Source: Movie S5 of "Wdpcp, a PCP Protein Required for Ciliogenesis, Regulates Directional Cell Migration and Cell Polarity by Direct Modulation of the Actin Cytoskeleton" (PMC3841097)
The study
The authors study mice carrying a Wdpcp mutation (Wdpcp-Cys40) recovered from a chemical mutagenesis screen. Wdpcp is the homolog of Drosophila Fritz, a planar cell polarity effector. They examine cilia, embryonic development, the cytoskeleton and cell movement.

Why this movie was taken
It belongs to the time-lapse comparison of motile behaviour in cultured mouse embryonic fibroblasts (MEFs). Top panel, labelled +/+: wild-type MEF. Bottom panel, labelled m/m: homozygous Wdpcp-Cys40 mutant MEF. The image is greyscale transmitted light with a shaded-relief look (DIC-like; the exact optics are not stated for this movie), with no fluorescent marker. An inverted microscope was used. The printed clock runs from 0 to 320 s; 33 frames imply about 10 s per frame, as in the methods, although the caption says 5 s. No scale bar is seen in the first and last frames.

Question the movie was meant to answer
How do the cell edge and cell extensions behave over about 5 min in wild-type and mutant cells, and do the two differ?

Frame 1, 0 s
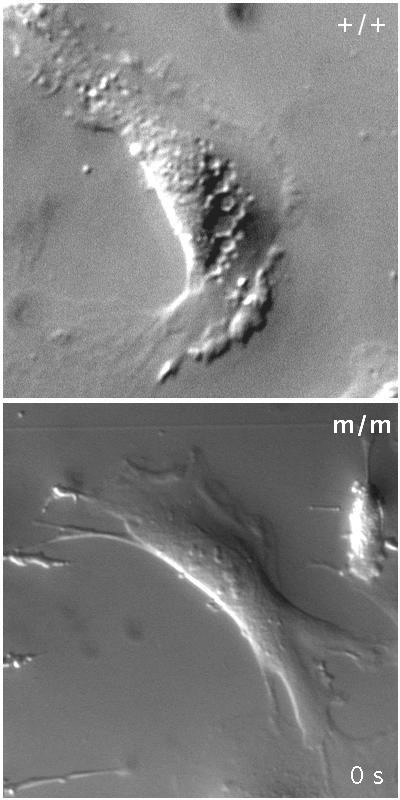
These are single fibroblasts crawling on a flat substrate. In such cells, Arp2/3-driven actin polymerisation normally pushes out a thin lamellipodium, young integrin adhesions either anchor it or fail and let it fold back as a ruffle, and myosin II contraction pulls in the body and rear. Wdpcp/Fritz is a planar polarity effector, linked in other work to septins, which help organise cortical actin. The movie therefore asks whether losing its normal function alters how the edge protrudes, ruffles and retracts over minutes.

The wild-type cell has a thick body packed with vesicles and granules, and a thin, almost organelle-free lamella spreads from its convex side. Part of that margin is heaped into a thick, lobed ridge, probably membrane ruffles lifted off the substrate. Its opposite, concave side is smooth and steep, as expected of an edge under tension between adhesions, probably backed by an actin cable.

The mutant cell is stretched into a spindle, with a similar taut concave side, but it ends in several narrow, tapering processes and has only low folds along its thin opposite margin. These could be anchored protrusions or retraction fibres; one frame cannot tell, nor can one cell per genotype establish a mutant shape.

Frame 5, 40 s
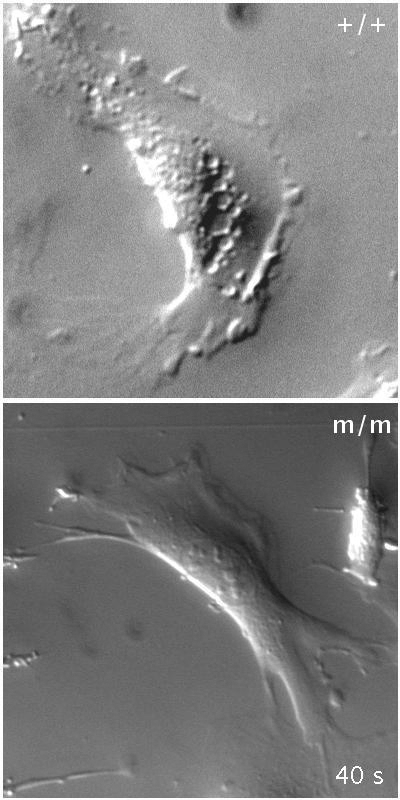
The wild-type fibroblast is remodelling its convex margin within tens of seconds, a pace that fits actin-driven ruffling with little movement of the whole body. Its thick, lobed ridge narrows into a straight crest that lengthens along the margin toward the opposite end of the cell, while the lower lobes shrink. Further along the same margin, small new ruffles rise. Probably, fresh actin assembly lifts poorly anchored membrane in one place as older folds collapse in another. The large vesicles barely shift, so the activity is mainly at the periphery. The taut concave side shows no clear cell response; its stepped outline at 30-40 s is probably a compression fault.

The mutant cell is quieter but not inert: its upper fold thins to a fine scalloped edge and a rounded swelling enlarges beside its lower processes. Most of its narrow processes stay in place, which favours anchorage, but the tip of the upper one draws back slightly. Elsewhere in the mutant culture, a thick process reaching into view, probably from another cell, withdraws by about half, so rapid retraction is possible there.

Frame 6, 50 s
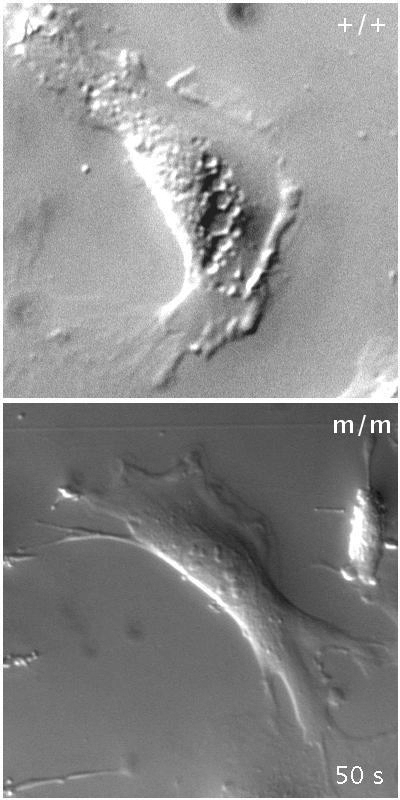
The wild-type fibroblast keeps reshaping its convex margin while its body stays put. The straight crest becomes smoother and more continuous, joining the thickened fold at its upper end. Below it, the lobes regroup into a row of small folds around the lower corner, and further along the margin toward the opposite end, the small ruffles merge into one angular fold. This turnover within about 10 s fits continuing actin assembly under weakly anchored membrane, though net advance of the edge is not evident. The large vesicles hold their arrangement, so contraction is not noticeably hauling the body forward. The concave edge runs as one smooth arc, consistent with sustained tension.

The mutant fibroblast changes little: its thin folds shift slightly, while most of its tapering processes neither extend nor retract visibly, still favouring anchorage.

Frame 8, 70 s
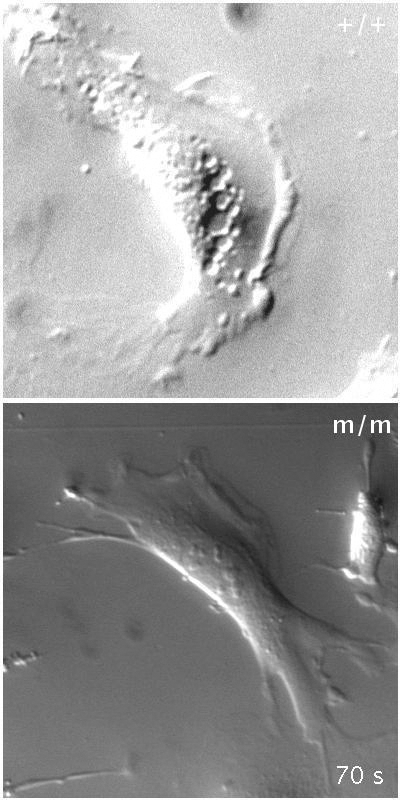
The wild-type fibroblast is spreading its ruffling along the convex margin. The crest's upper end swells by 60 s, then by 70 s draws out along the edge toward the opposite end of the cell, where patchy thickening nearly links it with the angular fold, now bent into an arc. Actin assembly probably propagates sideways from one stretch of edge to the next. A faint, thin rim now shows outside the crest, so flat lamellipodium may be extending past it, with the crest a fold standing behind the true edge; whether the edge is advancing is still unclear.

Below, the fold at the lower corner rounds into a compact knob, and a tapering fold toward the concave side shrinks to a small clump between 50 and 60 s, as expected of poorly anchored membrane collapsing. The vesicles stay put; the brighter concave edge follows a brightening of the whole panel, not a cell response.

The mutant's thin folds gather into a broader, straighter ridge along its upper convex margin, with a thin rim outside, so it too is ruffling along a stretch of edge. The tip of its upper process has drawn back since the start, while its other main processes hold, so anchorage is not equally firm in all of them.

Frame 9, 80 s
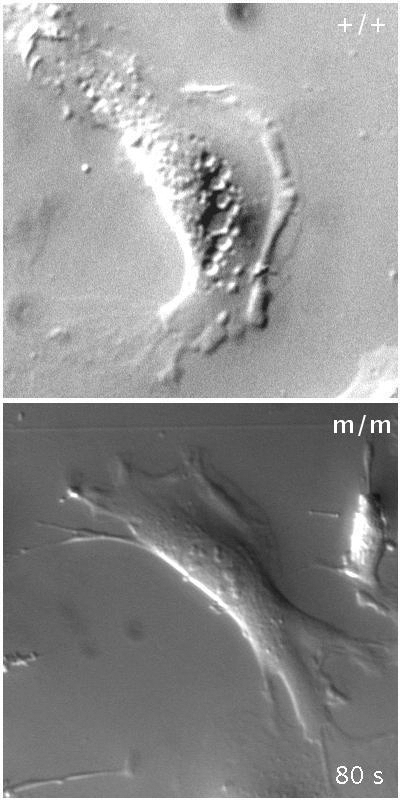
The wild-type fibroblast is rebuilding its ruffles around the lower corner, where the compact knob of 70 s has become an elongated, steep-sided fold almost in line with the crest. Such a change within 10 s suits fresh actin assembly under loosely attached membrane, though the knob could also have unfolded or tipped over. A short, narrow projection crosses the junction between fold and crest, perhaps a microspike or a pinched crease. Toward the concave side, the small clumps broaden into flatter folds and one lengthens outward, so the collapse there has given way to renewed ruffling or local protrusion.

The crest's lower part smooths and narrows, and the arced fold farther along the margin straightens into a low ridge, so growth and flattening coexist along one edge. The large vesicles keep their arrangement, giving no sign of body translocation.

The mutant's ridge along its upper convex margin broadens further. Its upper process keeps drawing back in small steps, which suggests that its tip adhesion is yielding, while the other main processes hold. Below a small neighbouring cell in the same culture, a raised flap widens, probably a ruffle at that cell's own leading edge.

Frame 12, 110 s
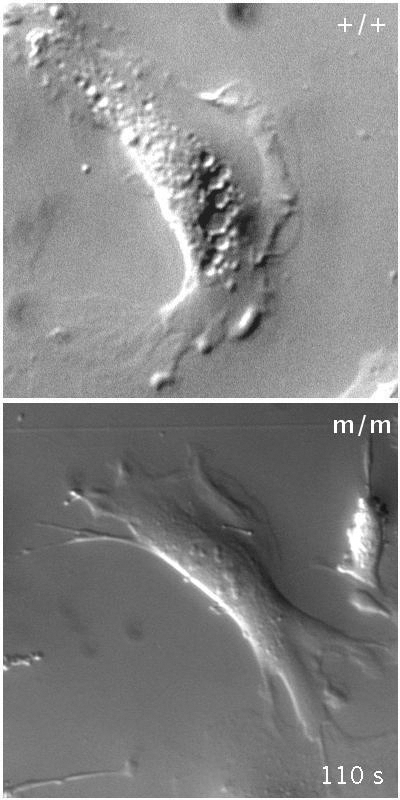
The wild-type fibroblast is partly flattening its ruffles back into the lamella while keeping its outer margin in place. The crest's upper part broadens and loses relief, leaving an angular ridge below, probably as the raised actin network disassembles and membrane settles. The crest has also drifted inward since the start, toward the body, while the thin rim outside it becomes clearer but advances little. That fits rearward actin flow carrying a fold behind a nearly stationary flat edge. At the lower corner, the elongated fold separates from the crest and shortens into a steep knob, while the extension toward the concave side gathers into a rounded tip, perhaps curling back after weak adhesion. The large vesicles keep their arrangement, so ruffling still is not moving the body forward.

The mutant remodels small folds around its lower side processes, and a swelling there rounds up. Its upper process continues to shorten, and a bead on a thin process just below it creeps toward the cell, as material can do along filopodia or retraction fibres, while its lower processes hold. The short rod over its upper lamella at 100 s was earlier in the open space beside the cell; it is probably drifting or swimming material, not a new filopodium.

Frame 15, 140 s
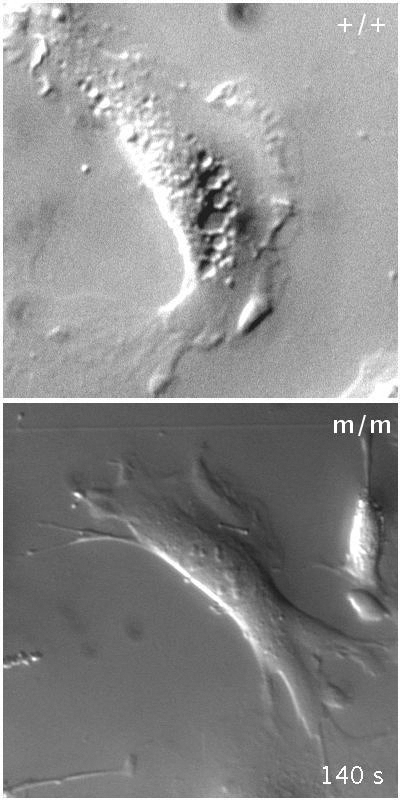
The wild-type fibroblast is shifting its ruffling from the crest to the two ends of its active margin. The crest's upper part breaks into a row of low bumps, probably as its actin network disassembles unevenly, while the angular ridge below narrows but persists. At the lower corner, the compact knob grows steadily into a large, pointed, steep-sided fold, suggesting renewed actin assembly beneath poorly anchored membrane. Toward the concave side, the extension keeps its rounded tip, while the clump between it and the corner breaks into smaller folds. A ruffle near the opposite end of the cell also lengthens, showing that activity is not confined to the convex margin. The outer rim shifts little and the large vesicles keep their arrangement, so this remains turnover without clear migration.

The mutant's upper process shortens further, having lost roughly a third of its length since 0 s, so it is retracting rather than firmly anchored; the bead on the thin process below also moves on toward the cell. The broad ridge on its upper flap persists, its lower side swelling shrinks slightly, and its lower processes hold. The rod now stays on the upper lamella, so it has probably stuck there.

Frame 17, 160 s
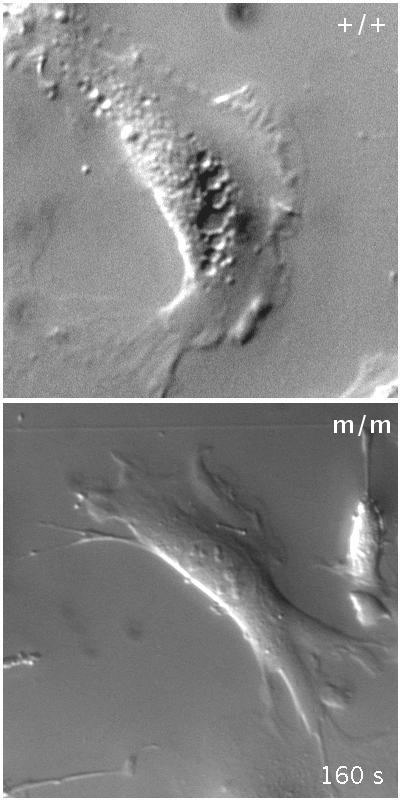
The wild-type fibroblast is letting its two most raised ruffles collapse while new relief appears elsewhere, so actin assembly seems to move along the margin rather than stop. The steep fold at the lower corner, largest at 140 s, narrows and splits into smaller lumps by 160 s. The angular ridge fades from its lower part upward, leaving a short spur. Meanwhile the crest's upper end sharpens into a straight, narrow fold, and the row of bumps extends toward the ridge and slightly outward, perhaps a modest local advance. Toward the concave side, the rounded tip smooths into a straight edge. The vesicles stay put.

The mutant's upper process stops shortening and its lower processes hold, while its upper flap becomes more scalloped; the bead on its thin process still creeps inward. The small neighbouring cell's flap, rounded at 140 s, turns angular within 20 s. If, as seems likely, it is that cell's own ruffle and the cell is also mutant, fast membrane remodelling is still possible in this culture.

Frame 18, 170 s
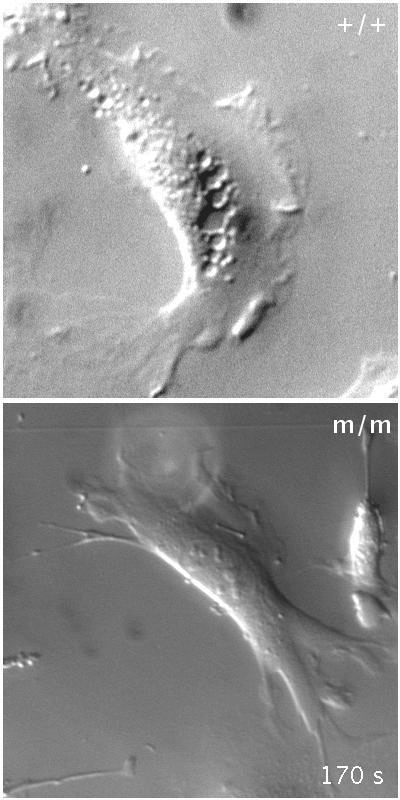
The wild-type fibroblast is re-forming a ruffle where one had just broken up: the lumps at the lower corner join within 10 s into one elongated, steep-sided fold. Actin assembly has probably resumed under the same loosely attached membrane, although the lumps could instead be parts of one fold that tipped back upright. Beside it, the spur left from the angular ridge condenses into a short bar across the margin, and the straight fold at the crest's upper end becomes more irregular. Small peaks also rise near the opposite end of the cell. The rim and large vesicles stay in place, so this is again turnover without translocation.

The mutant keeps its main processes, consistent with anchorage. A broad, hazy disc over its upper flap is probably out-of-focus material floating above, so any remodelling beneath it cannot be judged. The neighbouring cell's flap narrows again, supporting fast shape change there, though its identity remains uncertain.

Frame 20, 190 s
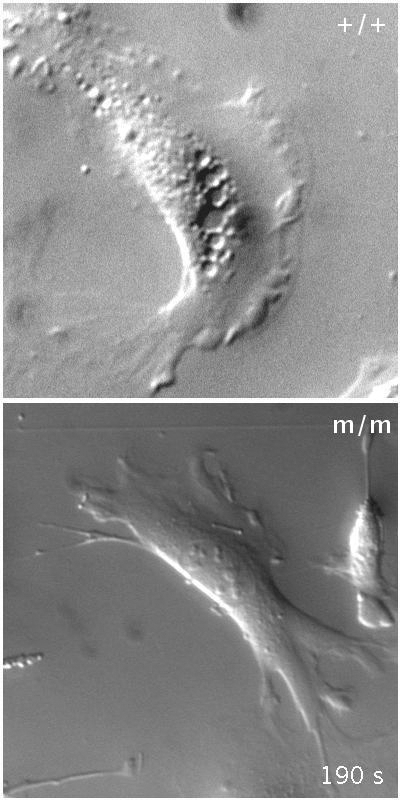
The wild-type fibroblast is starting to push its edge out as its tall ruffles settle. The thin rim along the middle of the convex margin, nearly stationary for the first two minutes or so, now moves outward, so flat lamellipodium is probably gaining adhesion; in other cells, new adhesions slow rearward actin flow (PMC2535565). The steep lower-corner fold lengthens along the edge by 180 s, then loses relief and breaks into lobes by 190 s. Higher on the margin, the short bar opens into an angular fold along the edge, while small peaks near the opposite end flatten. On the concave flank, small folds appear beside the granular body from 180 s, the first sign that this taut side can ruffle too. Toward the concave side of the lower corner, the tip of the extension thickens into a knob, suggesting membrane curling up where adhesion is weak. The large vesicles keep their arrangement.

The mutant's main processes hold their length, while its upper flap, now unobscured, raises a narrow looped fold outside the older broad ridge. The disc has gone, confirming it was floating material. The neighbouring cell's flap widens again into an angular shape, so fast remodelling continues there.

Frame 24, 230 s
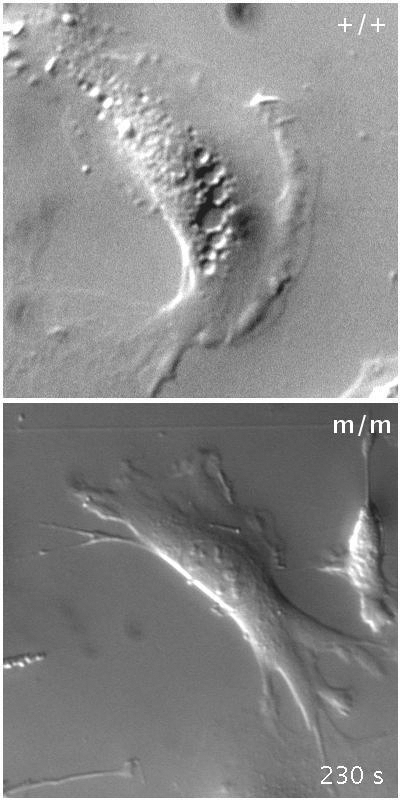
The wild-type fibroblast is merging its scattered ruffles into one smoother band along the convex margin, while flat lamellipodium extends beyond it. The outer rim keeps moving outward and the band follows, reversing the inward drift of the first crest, so this is real protrusion rather than ruffling in place. The angular fold closes into a short bar by 210 s and blends into the band by 230 s, as expected of raised membrane settling while actin assembly evens out along the edge. Ruffling persists at both ends: the upper fold sharpens and turns, and the lower-corner lobes regroup into a long fold. A thin rim also appears along the upper shoulder. On the opposite, concave flank, a row of small folds and a second faint edge nearer the tail end now stand off from the body, probably a new lamella starting to spread there. The extension's knob at the lower end smooths away, suggesting re-spreading. The large vesicles still keep their arrangement.

The mutant dissolves the broad ridge on its upper flap and raises small new folds there, and its lower side swelling frays, so its edge is active while its main processes hold. The neighbouring cell's flap crumples into a narrower, ragged tip.

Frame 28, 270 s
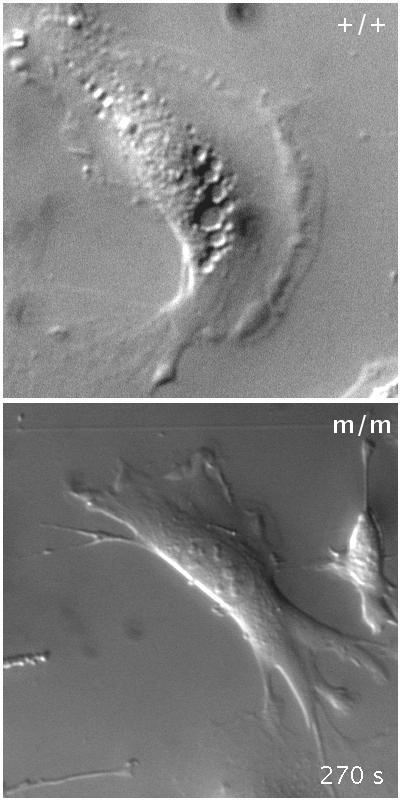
The wild-type fibroblast is now spreading on both flanks. On the convex side, its sharp upper fold shrinks from 240 s and is nearly gone by 270 s, while the scattered folds below join into a smoother, nearly continuous band. The band and the faint rim outside it both lie farther out; since about 160 s the middle of this margin has advanced by roughly two large-vesicle widths. On the concave flank, the folds near the tail end move outward until the new edge reaches a particle that had lain alone on the substrate, so lamella is replacing part of the formerly taut edge there. Local actin assembly has probably overcome the tension along that stretch, while the lower part of the concave arc stays smooth and taut. The lower extension gathers a knob by 250 s and draws back, probably for lack of firm adhesion. The large vesicles keep their arrangement.

The mutant raises a small pointed fold on its upper flap, its side swelling becomes slightly more compact, and its upper process begins to lengthen again. The neighbouring cell reshapes its side processes and its ragged lower end narrows, again faster than the main mutant cell changes.

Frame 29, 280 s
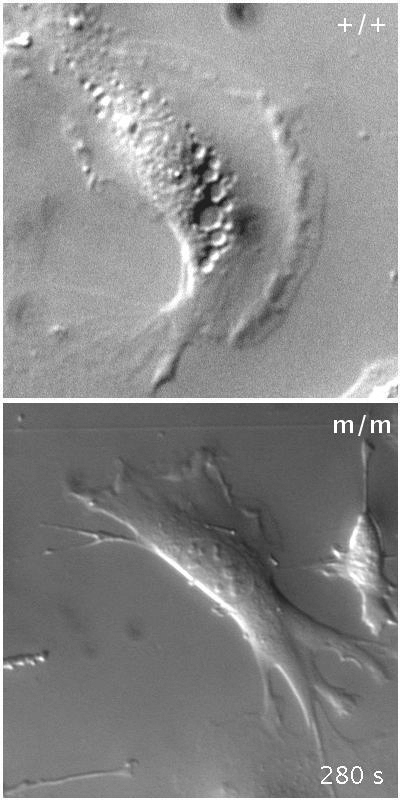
The wild-type fibroblast is breaking its smooth band back into separate ruffles, so the evening-out seen up to 270 s was temporary. Small peaks return along the band's upper half, and a short fold appears beyond its upper end, probably from renewed local actin assembly under weakly anchored membrane. At the lower corner, the fold straightens and sharpens in line with the band. The extension toward the concave side loses its knob and tapers again, as though curled membrane were unfolding. On the concave flank toward the tail, the new lamella gains a continuous outline: a beaded, ruffled front reaches the substrate particle, and a thin edge runs from it back to the body. The cell is thus protruding there as well as on its convex side. The convex rim shows little further advance, and the large vesicles hold, so forward movement of the body remains unproven.

The mutant bends its upper folds into a more angular outline, and its side swelling lengthens and frays. Its main processes hold over these seconds, consistent with anchorage while the flap and side branch remodel.

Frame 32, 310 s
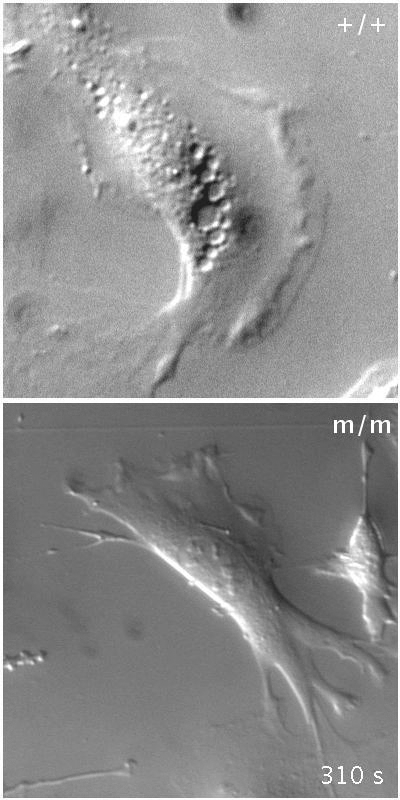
The wild-type fibroblast is extending its ruffling around the upper shoulder of the convex margin, probably because actin assembly spreads sideways into a stretch that had been fairly flat. The short fold beyond the band lengthens step by step from 290 s and by 310 s meets the band at a sharp corner. Below that corner, the band's small peaks merge into a more angular ridge, and a small knob forms where it meets the lower-corner fold, whose straight crest softens and breaks into lumps. A thin rim bows outward along the shoulder toward the tail, so flat lamella is probably advancing there too. On the concave flank, the new lamella keeps its outline and extends slightly lower as its ruffles flatten, which suggests that it has settled onto the substrate rather than folded back. The large vesicles and the lower concave arc hold, so the body still does not follow.

The mutant crumples its upper folds and rearranges the flap's side edge into an angular piece. Its upper process lengthens a little more while the others hold, so its edge is remodelling, not frozen. The neighbouring cell's lower end narrows to a knobbed tip.

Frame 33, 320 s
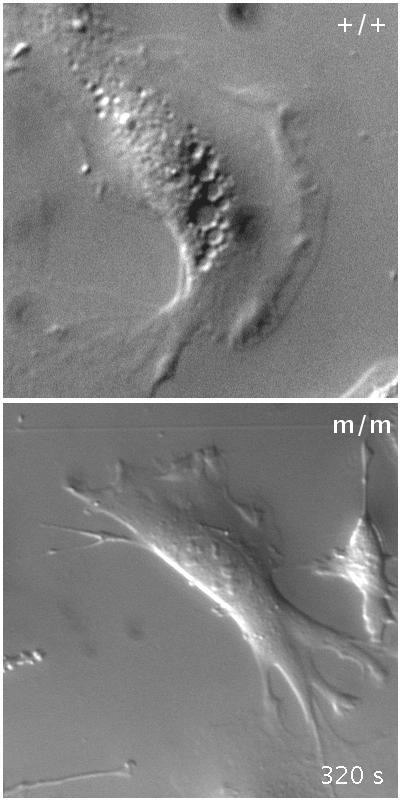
The wild-type fibroblast ends the movie still turning over its ruffles, now with more lamella on both flanks. Below the sharp upper corner, the band's peaks sink into a smoother, lower ridge, and the fold just beyond that corner fades, so the raised membrane there is probably settling as its actin disassembles. The lumpy lower-corner fold regains a longer, more continuous outline, with a flat rim outside it. On the concave flank, the ruffles flatten but the edge of the new lamella remains, beside the particle it reached earlier; the whole panel dims, so faintness there need not mean retraction. The vesicles keep their arrangement but have drifted over the movie by about one vesicle width, away from the convex front.

The mutant's upper process has regained about a third of what it lost, and the bead on the thin process has travelled steadily inward.

Over 320 s, the wild-type cell ruffles along a broad margin and gains lamella, while the mutant also reworks its upper flap, which ends in notched lobes, and slowly shortens and re-extends one process. That suggests a different pattern of edge dynamics, but one main cell per genotype cannot establish it.

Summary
Fibroblasts crawl when actin polymerisation pushes a thin lamella outward, adhesions hold it down or let it fold back as ruffles, and contraction moves the body. The wild-type cell does this in two phases. Until about 150 s its crest forms, drifts inward and breaks up while the rim along the middle of the convex margin barely moves. From about 160 to 270 s that rim advances by roughly two large-vesicle widths and a new ruffled band moves out behind it. From 180 s a second lamella grows on the concave flank near the tail, reaches a particle on the substrate by about 270 s and is still there at 320 s. The vesicle-packed body does not follow; it drifts about one vesicle width away from the convex front. The mutant keeps a spindle shape with a taut concave edge. It carries a long ridge on its upper convex margin until about 180 s, then breaks this into loops and notched lobes. Its upper process loses about a third of its length by 140 s, pauses, and regains about a third of that loss by 320 s. Actin, adhesion and tension are inferred, since nothing is labelled.

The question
The movie answers partly. The wild-type cell turns over tall ruffles along most of a broad convex margin and gains lamella on two flanks. The mutant's folds are lower and occupy a shorter stretch, and much of its outline is concave arcs between narrow processes, some of which shorten slowly. Its edge is therefore altered in pattern rather than immobile. The small neighbour in the mutant culture makes the same point: its upper end withdraws and its lower end advances by nearly half a body length. The two main cells clearly differ, but one cell per genotype cannot tie this to Wdpcp, nor can five minutes show a migration defect. Without a scale bar, and with possibly unequal magnification, protrusion speeds cannot be compared.

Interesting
The wild-type cell protrudes on opposite flanks at once, while its organelles move away from the larger front. It may be spreading, or shifting its front, rather than crawling one way. Confidence is high for the new lamellae and low for the cause. Longer movies with actin and paxillin markers, plus traction measurements, would test it.

The wild-type crest drifts inward while the edge is stalled, and the next band moves outward once the edge advances. New adhesions, which slow rearward actin flow in other cells (PMC2535565), may have switched the margin from ruffling to spreading. Confidence is high for the change of direction and low for adhesion as its cause. Imaging actin flow with paxillin would test it.

In the mutant, a bead on a thin process moves steadily toward the cell from about 70 s to the end. Particles elsewhere can be carried inward along filopodia and retraction fibres (PMC2518865), so this may be rearward flow or slow retraction. Confidence is high for the motion and low for the mechanism. Blinded comparison of many cells, with septin and actin labelling and wild-type Wdpcp rescue, would show whether process retraction differs between genotypes.

The wild-type cell's large vesicles could be macropinosomes formed by closing ruffles. None was seen to form, so confidence is low. Fluorescent dextran uptake, compared between genotypes, would test it.

